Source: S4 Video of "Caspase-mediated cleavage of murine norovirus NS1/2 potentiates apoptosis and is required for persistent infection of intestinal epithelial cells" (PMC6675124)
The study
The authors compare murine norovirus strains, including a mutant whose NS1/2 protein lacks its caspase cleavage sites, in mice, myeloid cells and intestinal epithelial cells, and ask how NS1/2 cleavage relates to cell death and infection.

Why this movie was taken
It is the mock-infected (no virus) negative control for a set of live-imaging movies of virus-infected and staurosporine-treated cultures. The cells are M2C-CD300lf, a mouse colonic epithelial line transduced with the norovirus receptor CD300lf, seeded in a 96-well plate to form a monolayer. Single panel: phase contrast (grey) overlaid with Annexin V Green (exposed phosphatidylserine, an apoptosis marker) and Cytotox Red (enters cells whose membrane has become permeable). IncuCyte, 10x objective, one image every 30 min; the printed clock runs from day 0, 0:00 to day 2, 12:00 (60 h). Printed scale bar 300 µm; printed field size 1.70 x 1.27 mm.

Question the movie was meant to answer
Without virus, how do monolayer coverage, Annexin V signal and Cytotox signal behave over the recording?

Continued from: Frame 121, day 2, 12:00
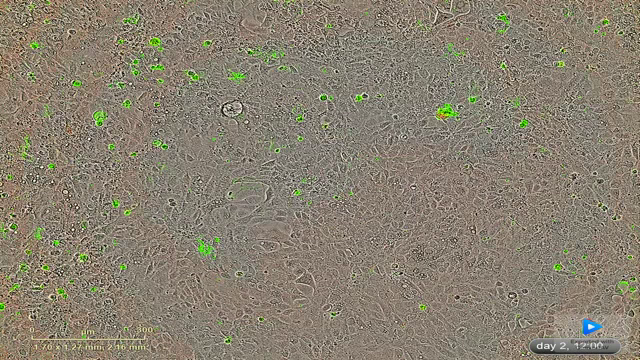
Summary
Mouse colonic epithelial cells build a sheet by dividing and spreading, while isolated cells die and most losses are absorbed without opening gaps. At 0:00 the sheet was thin in its centre. Rounded cells became touching pairs and reflattened, and by day 1, 2:00 the sheet looked nearly continuous. It still did at day 2, 12:00, although its left part had become coarsely granular.

Most deaths that could be followed looked apoptotic. Cells rounded and blebbed, then exposed phosphatidylserine, seen as Annexin V, within about 30 minutes to an hour and a half. Membrane leakage, seen as Cytotox, followed within half an hour in the fastest case, usually one to three hours, and about five hours in the slowest, or was never clearly seen. It was often weak and confined to the core of the remains. Two cells took up Cytotox first, at day 0, 11:00, one of them still flat half an hour before, so lytic death is likely there.

Annexin V sites became more frequent from day 1. Remains fragmented, drifted or dimmed, and living neighbours probably took some up. No focus of death spread through the sheet.

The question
The movie answers it clearly in direction, partly in amount. Without virus, coverage rises from incomplete (day 0, 0:00) through fuller (day 0, 22:00) to nearly continuous (day 1, 12:00; day 2, 2:30 and 12:00), with no visible collapse.

Distinct Annexin V sites, counted away from the margins, rise from about 5 in the first five hours to about 30 at day 1, 0:00 and nearly 50 in the last twelve hours, most densely on the left. Cytotox sites fall, from about 11 to about 5 around day 1, 2:00 and one or two at the end, including one conspicuous leaky cluster. The same count finds more than 80 Cytotox sites late in the companion field infected with strain CW3 and a peak above 100 with staurosporine, so the low number here is not a failure to detect.

Death rate is not measured. Remains linger, some labelled cells look alive, cell number grows, and Cytotox fades from the dead: in the staurosporine field it falls from over 100 sites to a few by day 2, 12:00 without recovery. This is one field.

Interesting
1. Some bright Annexin V cells stretched, rounded and reflattened for hours without Cytotox (day 0, 14:00 to day 1, 15:00). In one case a Cytotox-tinged remnant spread into such a patch (day 0, 22:30 to day 1, 0:00), which favours engulfment; intestinal epithelial cells can engulf dying neighbours (PMC10837083). Reversible exposure, known for viable cells (PMC12592367), or autofluorescence could explain others. I am fairly sure that some were alive. A very large flat cell that carried such label was probably dead by day 2, 6:00. Test with a probe-free control, a caspase reporter, and labelled apoptotic cells fed to membrane-tagged cells.

2. A vacuolated cell filled with vacuoles from about day 0, 9:00 and stayed largely unmarked for the remaining two days, becoming compact and round by day 2. It could be swollen endosomes, macropinocytosis, which crowding triggers in another epithelium (PMC12185762), or a cell that engulfed others. Its persistence is clear, its identity unknown. Test with dextran uptake, LAMP1 staining, PIKfyve activity measurements and confocal imaging.

3. Late Annexin V sites are denser on the left, where cells were already closer together at 0:00 than in the centre and where the sheet turns granular on day 2. Crowding can promote extrusion and death in other epithelia (PMC12571905), but drifting remains could also collect there, and the right margin was crowded too. Confidence is low. Test by seeding at graded densities, refreshing medium, and tracking deaths per cell with a nuclear marker.

